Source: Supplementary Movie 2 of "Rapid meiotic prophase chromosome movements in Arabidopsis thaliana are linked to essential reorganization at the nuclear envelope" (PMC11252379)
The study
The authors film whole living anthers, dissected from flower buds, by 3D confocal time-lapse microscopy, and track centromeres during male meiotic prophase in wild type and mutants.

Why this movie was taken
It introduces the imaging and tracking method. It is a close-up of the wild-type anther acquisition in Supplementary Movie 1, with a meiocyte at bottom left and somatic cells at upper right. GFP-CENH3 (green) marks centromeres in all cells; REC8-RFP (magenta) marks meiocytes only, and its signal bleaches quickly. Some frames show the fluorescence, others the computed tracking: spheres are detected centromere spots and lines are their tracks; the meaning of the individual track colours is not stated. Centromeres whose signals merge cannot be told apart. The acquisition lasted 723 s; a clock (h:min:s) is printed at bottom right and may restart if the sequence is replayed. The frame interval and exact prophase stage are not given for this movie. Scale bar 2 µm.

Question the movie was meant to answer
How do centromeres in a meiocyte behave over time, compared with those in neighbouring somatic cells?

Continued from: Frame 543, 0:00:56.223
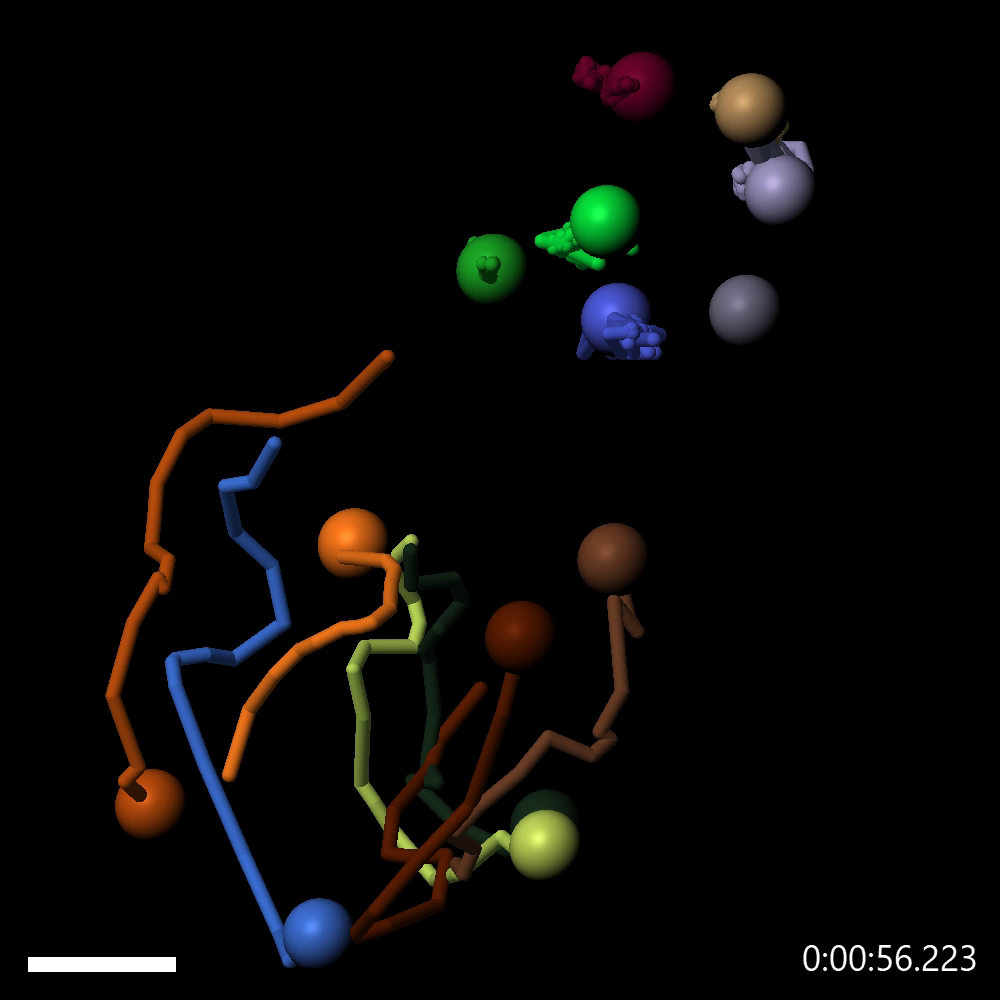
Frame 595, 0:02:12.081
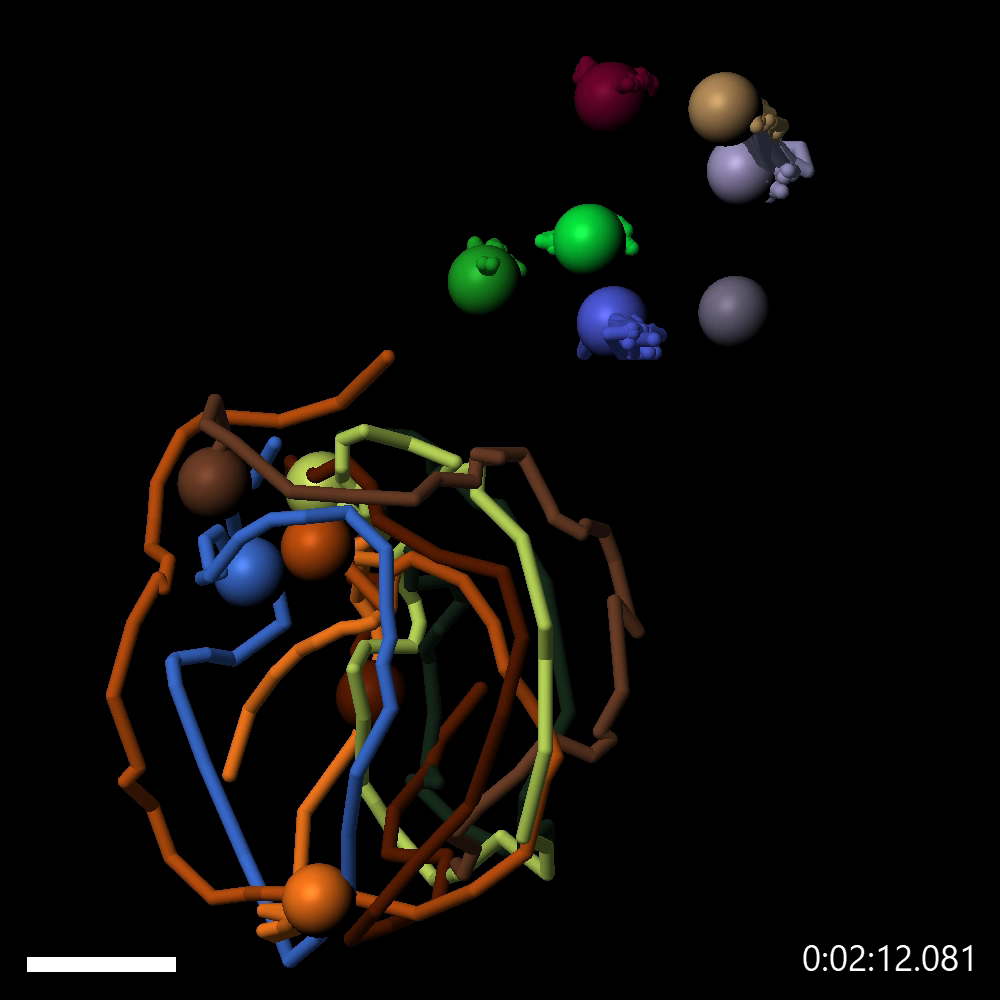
The meiocyte carries its centromeres in a sustained, mostly counterclockwise circulation, which strengthens the case that its chromosomes turn together within the nucleus, in the opposite sense to the 5:22 turn. The centromere that began nearest the somatic cells passes along the base and up the near flank, travelling about 12 µm in 76 s (0.16 µm/s). Since the restart its path has traced nearly a full oval, about 6 by 7.5 µm, close to the REC8 territory, so it probably runs near the nuclear envelope.

Rigid in-plane turning is not enough. One centromere crosses the middle outward at up to 0.2 µm/s while another passes it toward the base, where it stays from 1:34. Tilt in depth or separate pulling could explain this. Motion eases after about 1:46–1:57, with most centromeres gathered at the outer end, again suggesting intermittent force. The two travelling companions remain close while both are visible.

Somatic centromeres shift at most about 0.6 µm, slightly more than last interval.

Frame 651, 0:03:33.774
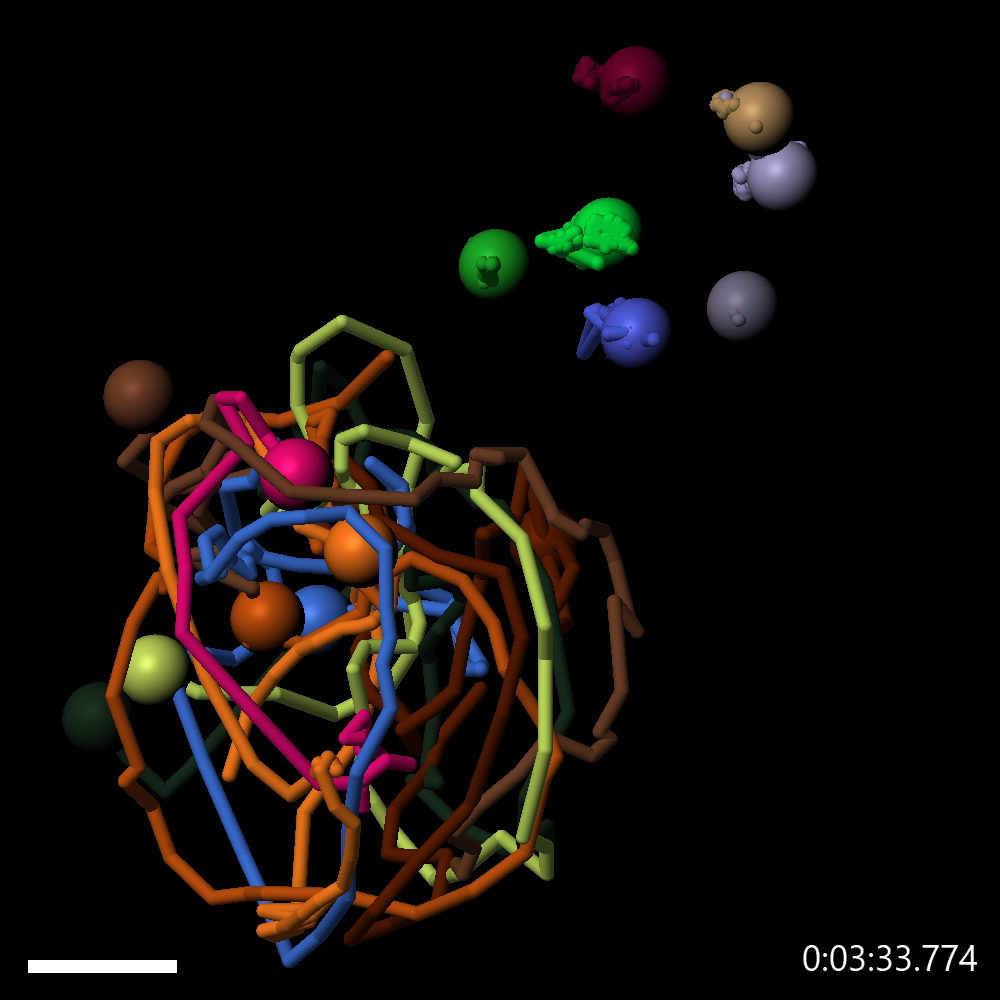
The meiocyte reverses the circulation of its chromosomes: the counterclockwise flow eases, then from about 2:53 most centromeres sweep clockwise, as they later do at 5:22. The force therefore changes direction within a minute or so, unlike a steady one-way stream.

The tracks now support my tentative 3:07 identification. A basal centromere and a partner newly detected near 2:18 creep inward, then move to the outer flank between 2:53 and 3:08 at about 0.2 µm/s, and round the outer end about 1 µm apart. The partner's straight 2.7 µm run is detected at intermediate points beside its neighbour, so it is probably real movement. The earlier two companions also stay within about 1 µm around a clockwise loop, suggesting pairing or another physical link. One centromere meanwhile lingers on the outer flank and another climbs the near flank, so rotation is not rigid.

Somatic centromeres shift 0.15–0.6 µm, mostly in a shared direction, suggesting slight drift, too little to explain the meiocyte's motion.

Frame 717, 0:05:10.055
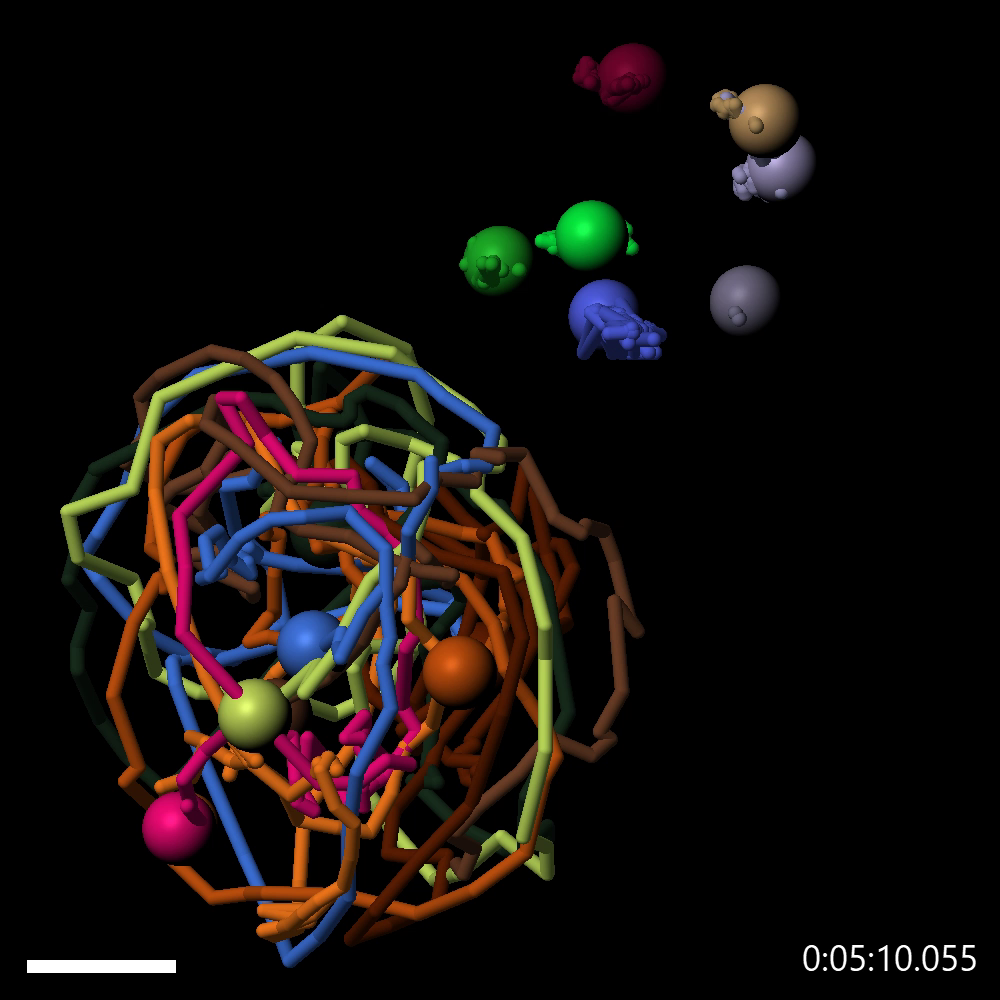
The meiocyte completes a clockwise turn of its chromosomes, then loses that order. Until about 4:23 three centromeres climb the outer flank and round the outer end at roughly 0.2 µm/s, while two others descend through the interior and swing along the base to the outer side. The tracks thus agree with the turn of CENH3 and REC8 together seen at 3:52–4:22, and identify it as largely coordinated turning of the chromosome set. Motion then drops to 0.07 µm/s or less until 4:38, consistent with intermittent force. Afterwards several centromeres converge centrally from the outer end, and a basal one reverses, which rigid in-plane rotation cannot explain.

The basal pair that moved together earlier stays within about 1.4 µm until at least 4:58, favouring a link, though homology remains unproven. The other companions separate to about 2.6 µm, so shared flow may explain their joint travel.

Somatic centromeres shift only 0.1–0.5 µm, without a common direction, so the turn belongs to the meiocyte.

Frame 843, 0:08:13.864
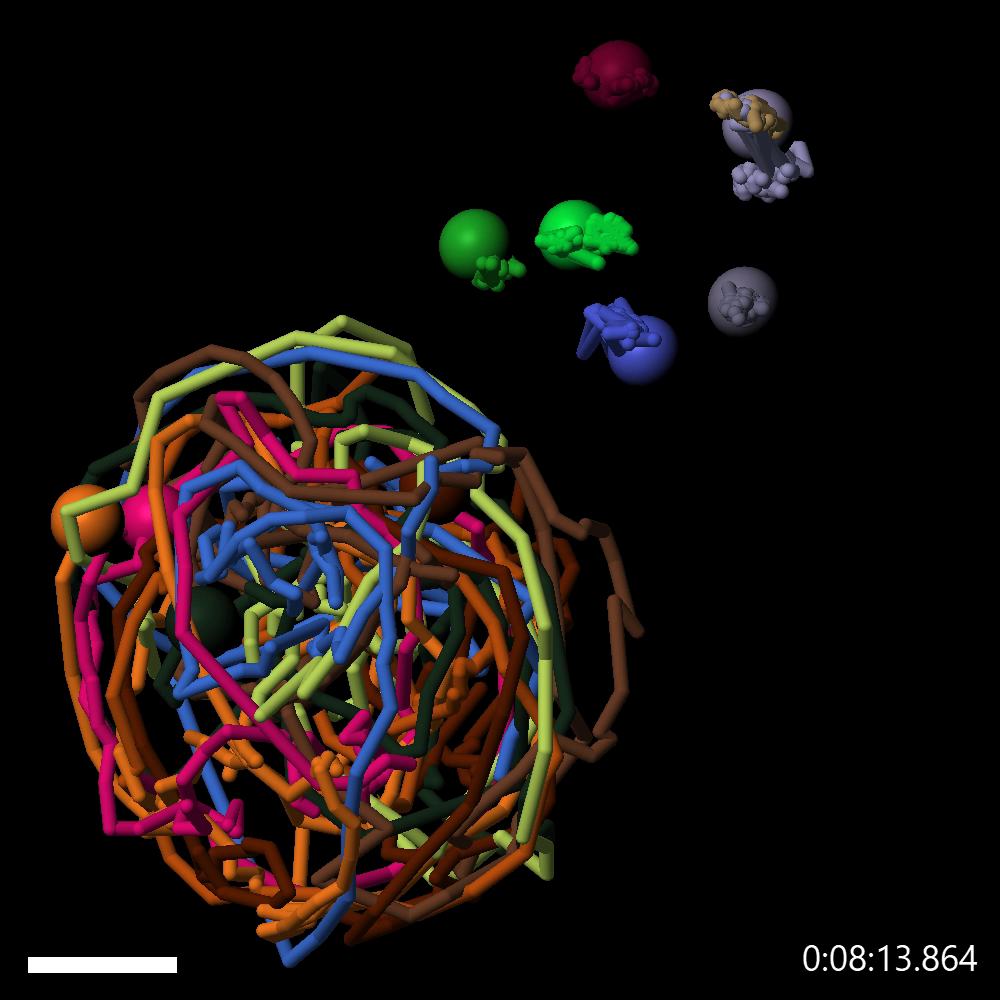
The meiocyte restores the clockwise order it had lost near 5:10 and carries centromeres around most of its nucleus. The basal pair that has travelled together since about 2:20 leads the way: about 0.8 µm apart on the outer flank at 5:39, the two round the outer end, descend the near flank side by side, sit at the base at 7:12 and return up the outer flank by 8:13, still within about 1 µm. One has a traceable circuit throughout, reaching roughly 0.18 µm/s after 6:43. Its partner is hidden for short stretches, but a full circuit in company makes pairing or another link more plausible.

The timing supports my earlier reading that one cluster moved from near flank to base around 6:31–7:20. Rotation is not rigid: another centromere lingers basally from 6:11 to 6:43 before climbing, while one wanders centrally, then crosses about 4 µm by 7:12. Many gather basally at 7:41, then spread, consistent with uneven pulling or tilt.

Somatic centromeres end 0–0.7 µm from their starts. One spot disappears and its neighbour's track jumps there, probably through signal merging or an identity switch, so some longer somatic tracks overstate real movement.

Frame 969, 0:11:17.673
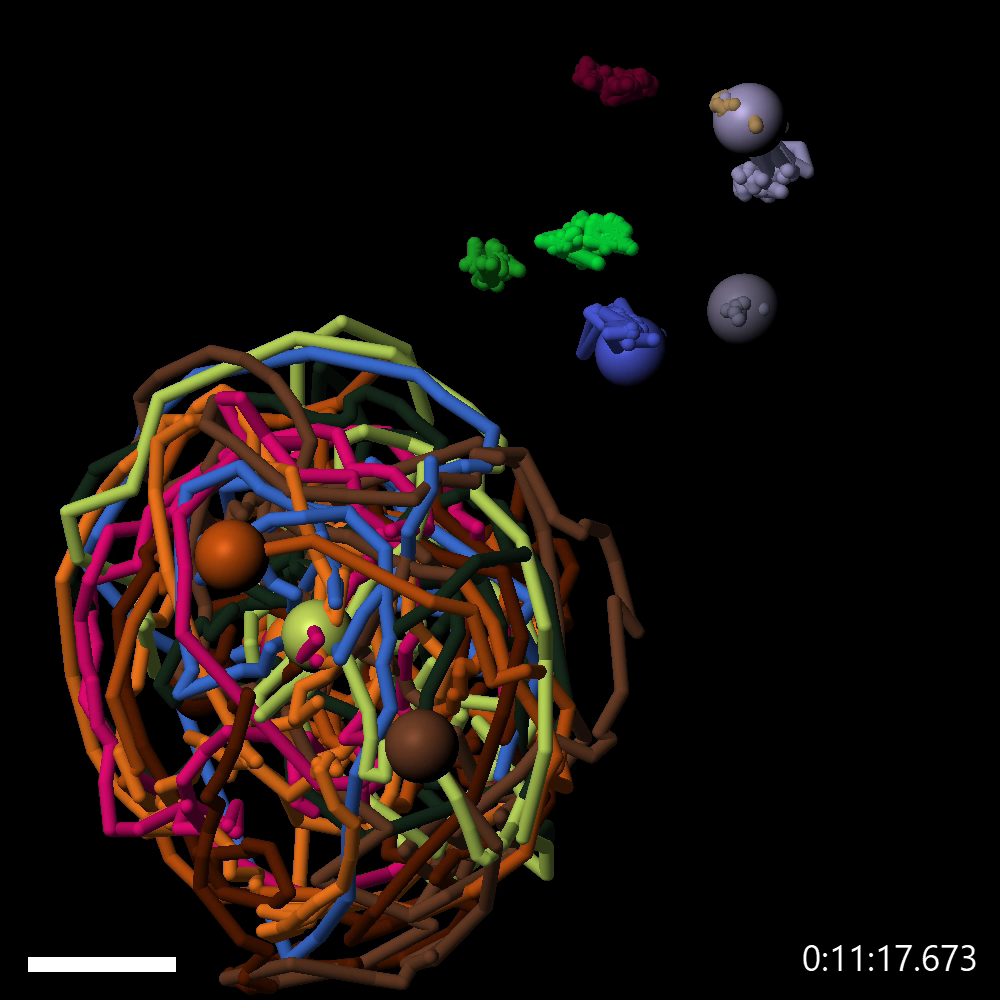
The meiocyte continues its clockwise turn to about 9:20, draws its centromeres inward, and from about 10:42 reverses. The two companions round the outer end, turn toward the centre and stay 0.8–1.4 µm apart until about 10:16. Holding together since 2:20, through a full circuit and changes of direction, favours a physical link, perhaps pairing, over shared flow, though homology remains unproven.

The outermost visible centromere recedes about 2.5–3 µm from 8:45 to 10:16, near 0.03 µm/s, as CENH3 signals showed, while others reach slightly beyond the earlier basal limit. The chromosome set thus shifts or tilts within the nucleus, as in earlier excursions, but not rigidly, since a basal centromere climbs the outer flank after 9:44. After 10:48 one centromere crosses from near to outer flank, about 5.3 µm at 0.18 µm/s or more, as two others also move outward. This is the start of counterclockwise circulation, suggesting renewed pulling in the opposite sense.

Tracked somatic centromeres end within about 0.2 µm of their starts. Detections thin in both cell types, probably through CENH3 dimming or merging, not centromere loss; one somatic track hops repeatedly between two sites, consistent with an identity switch.

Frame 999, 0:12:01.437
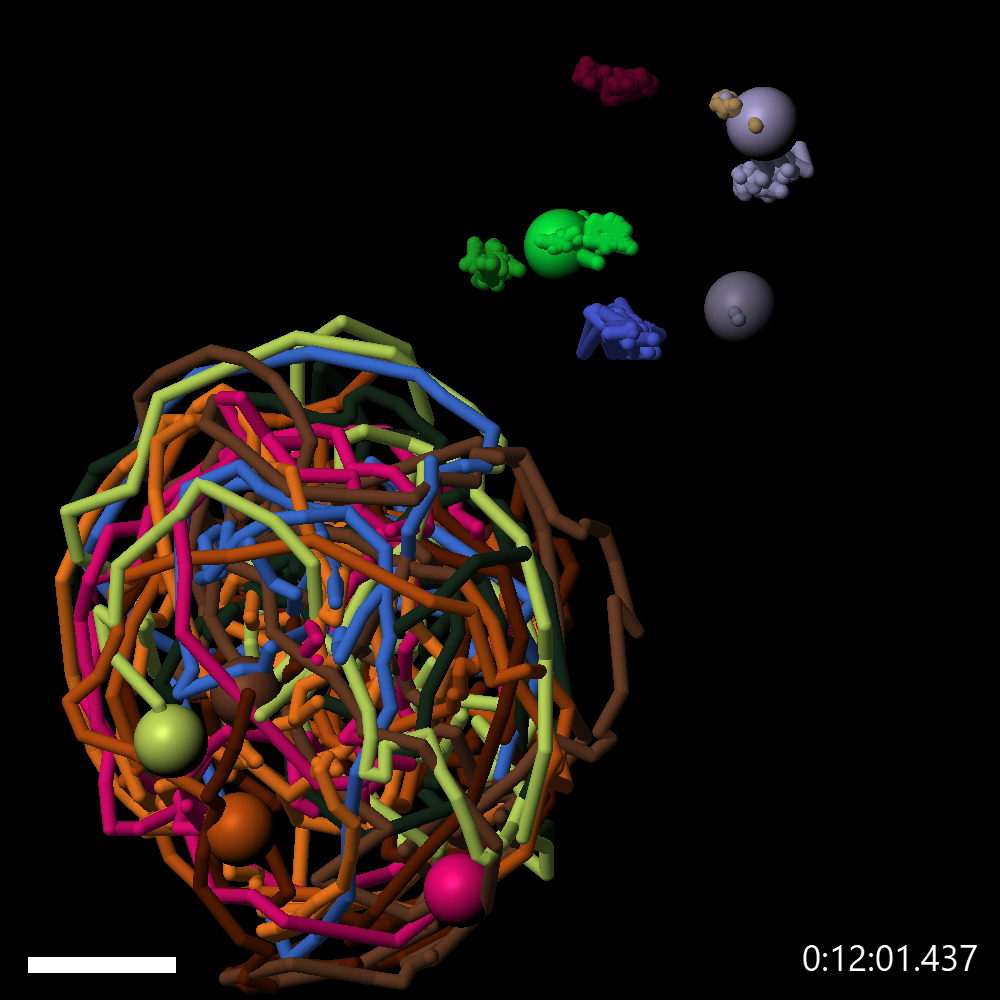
The meiocyte ends the recording in the counterclockwise circulation that set in near 10:42, now at its fastest. Two centromeres sweep from the upper interior to the outer flank and down toward the base, about 6–7 µm in 44 s (0.14–0.16 µm/s). A third, detected by 11:41, runs basally and then along the base toward the near flank at nearly 0.3 µm/s, among the fastest here. The tracks bear out the turning already read from CENH3, probably of the chromosome set within the nucleus. It is not rigid, since another centromere crosses the interior, then turns back basally after about 11:46. The first two stay 1.3–2.2 µm apart, which shared flow alone could explain.

Continuously detected somatic centromeres end within about 0.2 µm of their starts; one 0.7 µm hop and return is probably an identity switch. Reversible, uneven motion thus belongs to the meiocyte, consistent with cytoskeletal forces acting at its nuclear envelope, though these remain unseen.

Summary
This wild-type male meiocyte moves its chromosomes micrometres at a time, with pauses, while somatic centromeres in the same anther stay confined. GFP-CENH3 follows centromeres in both cell types; REC8-RFP identifies the meiocyte, and its fading fits bleaching. The fluorescence pass (1:38–11:59) and the replayed tracks show the same events at the same clock times. Behind the shuffling lies order: counterclockwise circulation to about 1:40, slowing by 2:12; clockwise from 2:53 to 4:23; a lull; clockwise again from about 5:22 to 9:20, unevenly; counterclockwise from about 10:42 to the end. The REC8 mass turns with the centromeres, by roughly 85° at 3:52–4:22 and 100° at 5:31–6:11, so much of the motion is bodily turning of the chromosome set. Centromeres also cross the interior or pass one another, so it is not rigid. The envelope is unlabelled here, but in another wild-type meiocyte of the study an envelope landmark kept its angle within about 10° while centromeres moved past it; turning inside a nearly still envelope is therefore likelier than spinning of the whole nucleus. In maize, prophase chromatin also combines bulk rotation with movements of short segments (PMC7438012). Arabidopsis SUN1 and SUN2 are implicated in telomere movement and clustering (PMC9140367), so a SUN-linked drive is plausible, but this movie shows no motors, bridges or telomeres.

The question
Meiocyte centromeres range widely and reverse direction; somatic centromeres jitter in small territories. Projected step speeds average about 0.12–0.14 µm/s in the meiocyte and 0.02–0.05 µm/s in somatic tracks without obvious identity switches; over 29 s, centromeres typically end 2–4 µm away against 0.1–0.2 µm. By 12:01 the meiocyte's tracks cover an oval about 8 by 9 µm, whereas most somatic tracks span roughly 0.5–1 µm. Tissue drift cannot explain the contrast. The study's leptotene movie shows little centromere movement and its zygotene movie much more, so this meiocyte is probably past leptotene. The answer rests on one main meiocyte and a few somatic centromeres, with merging, bleaching and uncertain depth, and does not establish mechanism or function.

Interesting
First, the chromosomes' circulation pauses and reverses, which could mean that competing or intermittent forces act on them. Reversal is fairly certain; its cause is not. Imaging microtubules, actin and the nuclear envelope together, with drug treatment or SUN/KASH mutants, would test it.

Second, two centromeres stay about 0.6–1.4 µm apart, where both are visible, from about 2:20 to 10:16, through a reversal of the flow and a full circuit of the nucleus. They are probably paired or physically linked, whereas another couple separates after travelling together. Brief hidden intervals leave some doubt, and homology is unproven. Chromosome-specific labels and pairing mutants could distinguish homologues from chance neighbours.

Third, the chromosome set repeatedly withdraws from the outer end by 2–3 µm (4:12–5:21, before 7:20, 8:40–10:19), recovering after the first two. An off-centre mass turning or tilting could explain this; steady nuclear migration is less likely. Confidence is moderate, because depth is unseen and CENH3 dims late. A nuclear-envelope marker imaged with REC8 and a plasma-membrane marker would separate these possibilities.

